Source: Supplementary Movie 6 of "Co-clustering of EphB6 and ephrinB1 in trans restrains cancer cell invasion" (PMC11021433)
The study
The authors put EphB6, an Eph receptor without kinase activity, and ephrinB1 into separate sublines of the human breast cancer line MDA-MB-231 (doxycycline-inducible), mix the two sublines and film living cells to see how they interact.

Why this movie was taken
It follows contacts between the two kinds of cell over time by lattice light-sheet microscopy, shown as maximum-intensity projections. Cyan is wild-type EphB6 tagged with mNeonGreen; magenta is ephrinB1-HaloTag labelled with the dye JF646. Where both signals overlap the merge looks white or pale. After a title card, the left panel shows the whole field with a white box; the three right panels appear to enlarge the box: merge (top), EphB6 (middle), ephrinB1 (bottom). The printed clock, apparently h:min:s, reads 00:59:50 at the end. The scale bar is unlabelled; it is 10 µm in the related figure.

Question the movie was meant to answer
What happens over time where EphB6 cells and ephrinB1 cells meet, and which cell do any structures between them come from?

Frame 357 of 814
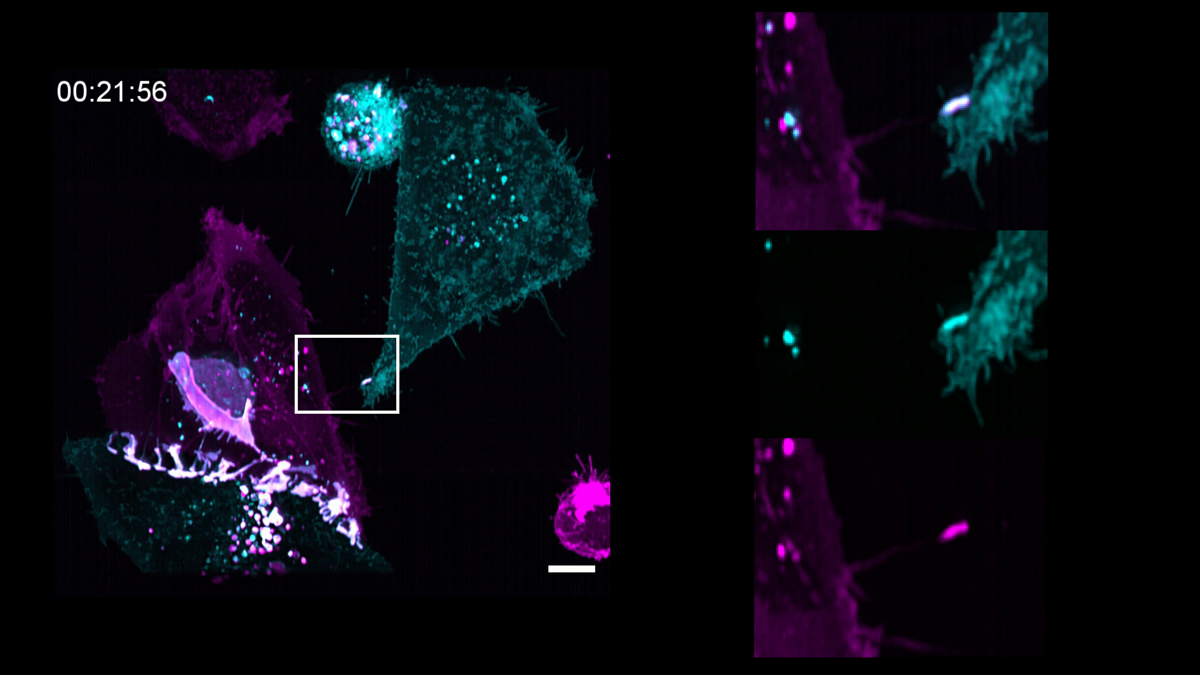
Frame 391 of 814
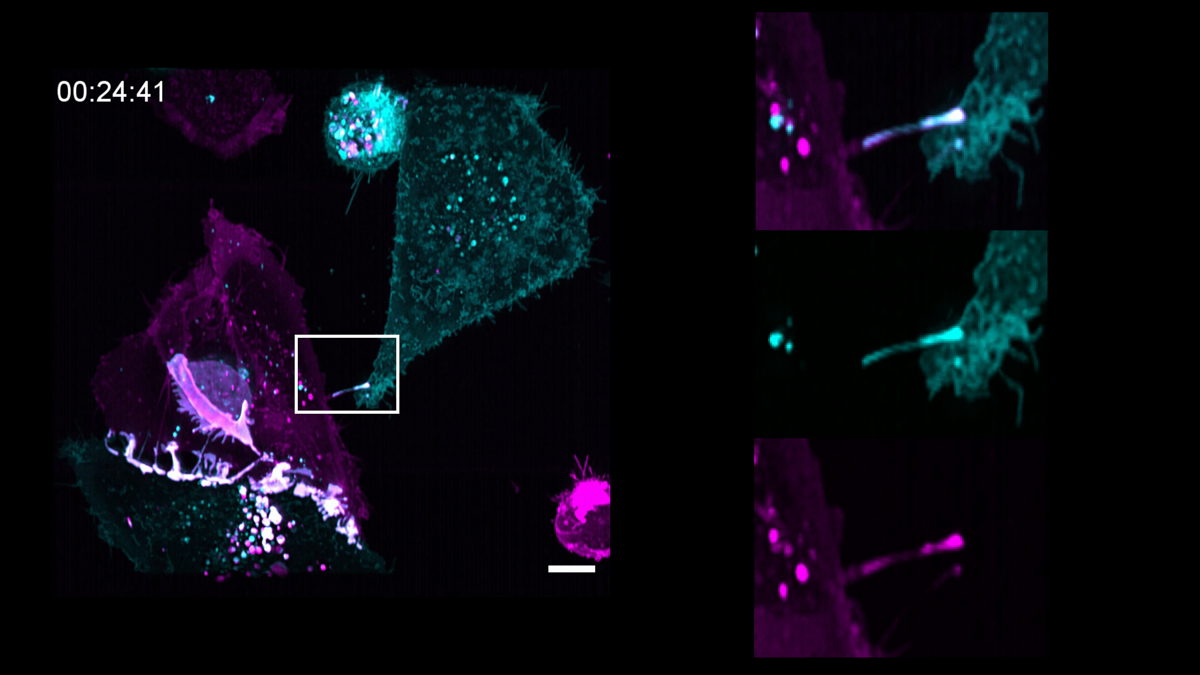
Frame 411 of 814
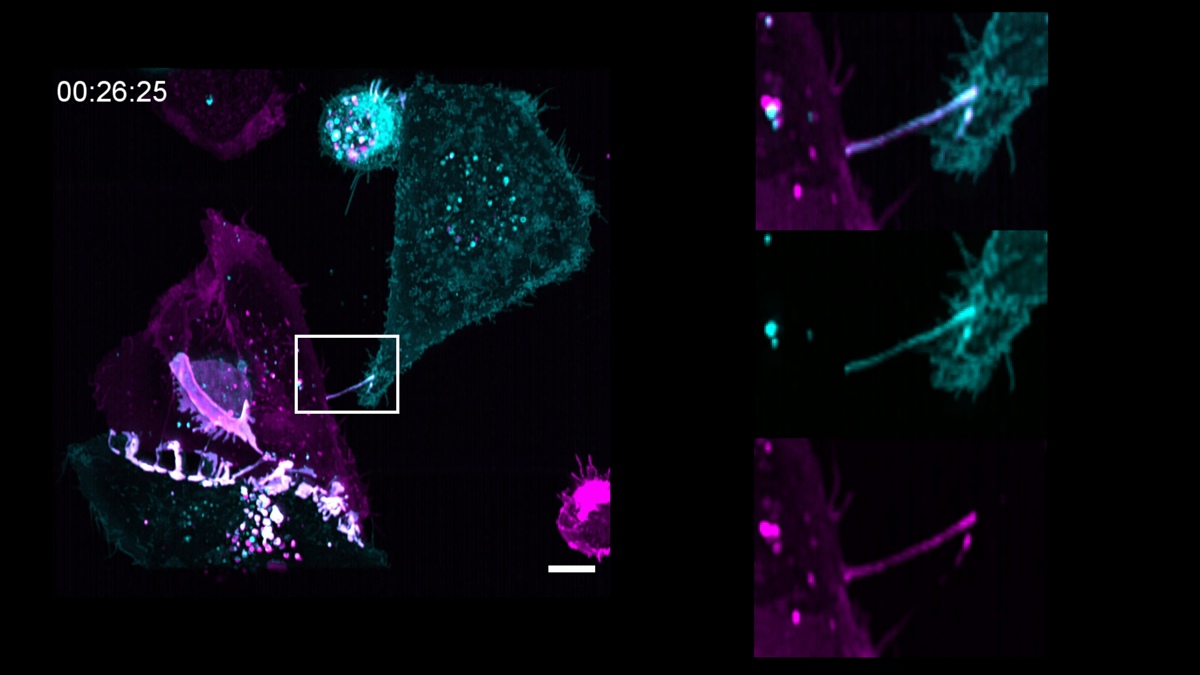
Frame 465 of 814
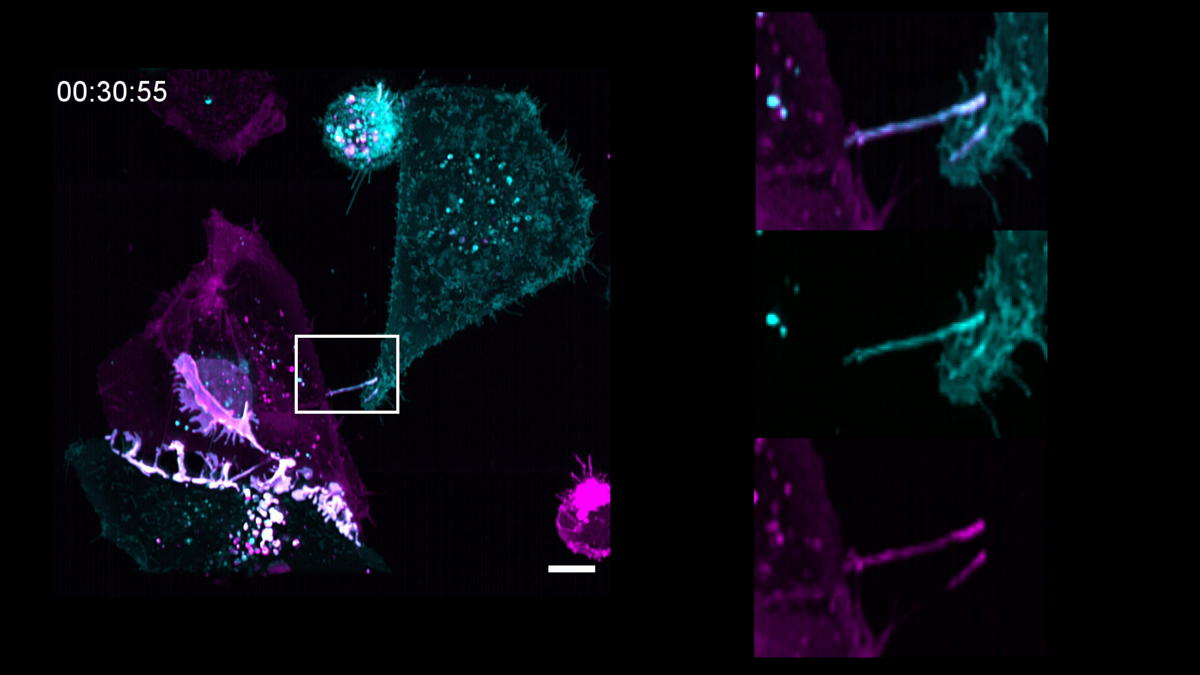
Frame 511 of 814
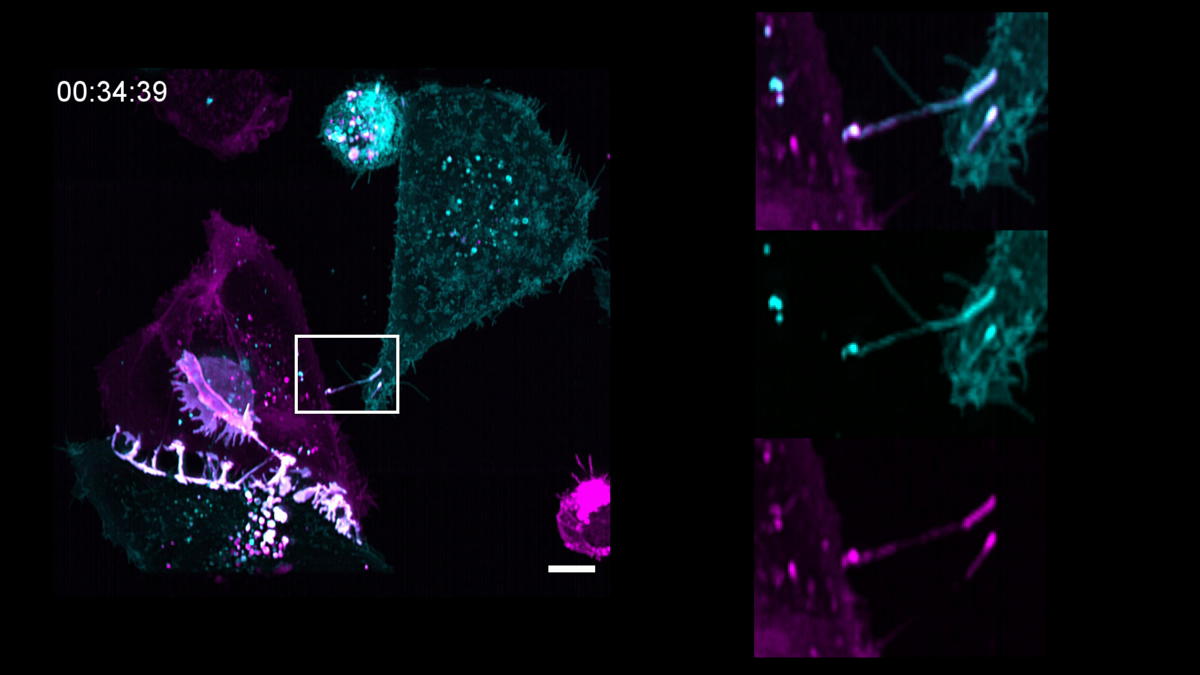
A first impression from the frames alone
Tubule growth and moving complexes share one speed, as on a single conveyor. Seen in the notes' tracking: the first tubule grows at about 2 µm/min or slightly more, the second at about 2 µm/min at first, and fronts and beads run outward at about 2-2.6 µm/min. Inference: one machine may do both jobs. Retrograde actin flow inside the bound ephrinB1 protrusion could haul co-clusters toward the ephrinB1 cell and draw EphB6 membrane out behind them. Established: particles bound to filopodia can be carried cell-ward by retrograde flow. On this view the tubule is pulled out by the partner and not pushed out by its own cell. Motion of similar speed toward the EphB6 cell at 56-58 min is a problem for a one-way conveyor.

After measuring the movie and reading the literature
Clusters glide both ways along cell-joining tubes
In four membrane tubes joining cancer cells, the growing tip and the receptor-ligand clusters both travelled toward the partner cell at about 1-3 micrometres a minute, but not at one shared speed, and cluster traffic ran backward for a while in at least two tubes; what drives it is untested.

What the data cannot show comes first. No actin label or drug is present, so neither the motor nor the cell that supplies it was tested. One test went against the shared-conveyor idea: tip and cluster speeds agree in only 2 of 4 tubules.

Two tubules grow from an EphB6 cell toward an ephrinB1 cell in Movie 6; in the first, the ephrinB1 protrusion is visibly there beforehand. Two more were measured in Movie 4. In all four the tip advances toward the ephrinB1 cell, at about 0.9 to 3.5 µm/min. Behind the tips, bright bands travel the same way at about 1.3 to 3.5 µm/min. In tubule 2 one band moves at 3.5 or more while the tip makes only 1.1 to 1.6, and in Movie 4's right tubule a later bead outpaces the earlier tip. "Same range" is correct; "one speed" is not.

I then counted without drawing lines. Of 36 two-minute windows, 24 carry a significant direction in the ephrinB1 channel: 16 outward, 6 inward, 2 near zero; the EphB6 channel gives 17, 6 and 2 of 25. The outward majority is borderline, and within Movie 6 it is only 8 to 5. The inward share is real: in tubule 1 a bead returns about 8 µm at 3.05 µm/min at 55-58 min, and tubule 2 runs back more slowly at about the same time. Whole-cell drift is far too slow to explain this.

Retrograde actin flow in the ephrinB1 protrusion remains the best single account of the outward runs, at about 40%. The nearest opened paper reports virus particles at 2.2±0.8 and actin at 2.5±0.9 µm/min on filopodia, and stopped the particles with actin and myosin drugs. Here only the speed and direction are shared. Separate causes for tip and clusters, or opposed flows from the two cells, fit the mismatches and reversals.

The source paper reports clusters moving along tubules into ephrinB1 cells and calls it lateral diffusion. Its figures of this experiment (1, 2, 3) plot no speeds. My simulations show that diffusion of a few spots can mimic short directed windows, so I no longer say it is excluded; the fast, coherent runs in tubule 1 and Movie 4's left tubule make it unlikely as the sole cause.

Verdict: real transport, mostly outward, in four tubules from two movies, sometimes reversed. New are the measured speeds and reversals. Cause unknown.

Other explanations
(a) Opposed actin machines in the two cells, about 20%. For: outward and inward runs of similar size in tubule 1, reversal at different times in tubule 2. Against: one main reversal episode per Movie 6 tubule; no label.
(b) Separate causes: the tip advances by adhesive engulfment/zippering (the authors' model), clusters move by something else, about 20%. For: mismatched speeds in 2 of 4 tubules. Against: similar range, parallel bands in tubule 1 and Movie 4 left.
(c) EphB6-side actin growth or plus-end motor pushing outward, about 10%. Fits direction; not excluded.
(d) Lateral diffusion, the paper's wording, about 10% as the main cause. My simulated diffusing spots also gave significant windows with random sign and apparent speeds up to 1.75, so single windows and MSD exponents do not exclude it (lost tracks also gave exponents 1.3-1.6). Against: runs at 2.0-2.75 with semblance 0.62-0.83 (tubule 1 and Movie 4 left), v 0.49 or less in my fastest-diffusion simulation and at most 0.76, near zero speed, in the slowest; few simulated windows (18). The 8 µm straight run is also unlike diffusion.
(e) Drift or projection artefact, under 3%.

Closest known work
Nearest opened: PMC2518865: HPV-16 particles ride filopodia cell-ward at 2.2±0.8 µm/min, matching actin flow 2.5±0.9 and stopped by cytochalasin or blebbistatin. Same: directed motion, speed, toward the cell owning the protrusion. Differs: inert particle, free filopodium, no partner membrane; cause tested there, not here. PMC6689027 (opened): filopodia pull a tip-bound bead; retrograde patches 31±5 nm/s. Abstract openings only: PMC12936205 (immune-synapse clusters moving inward and outward), PMC5836524 (EphB2:ephrinB1 trans-endocytosis). Left as new: measured speeds and reversals of Eph-ephrin clusters in double-membrane tubules. Seven searches found no such report; absence from them is not proof.

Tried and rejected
Rejected: single speed; strictly one-way traffic; drift. Withdrawn from my earlier draft: (1) MSD exponents as proof of directed motion, since failed tracks give 1.3-1.6; shuffled data do give lower medians (0.84-0.97 v 1.43); (2) the Movie 4 right-tubule "front matches tip", which is one object; (3) the claim that cell edges move about 1 µm: the first lobe edge measure was floored at 13.8 µm and the ephrinB1 edge missing in many samples; redone with a lower floor, 13.8-14.9 µm, and by registration; (4) "always toward the ephrinB1 cell" in Movie 4, as one window is inward. Also rejected: synchronous reversal of both tubules (timing differs); first tubule 2 trace, replaced; a check ran out of memory. Guided fits are biased toward the drawn line. Not possible here: actin label, myosin inhibition. Not done: EphB1 cluster speeds.

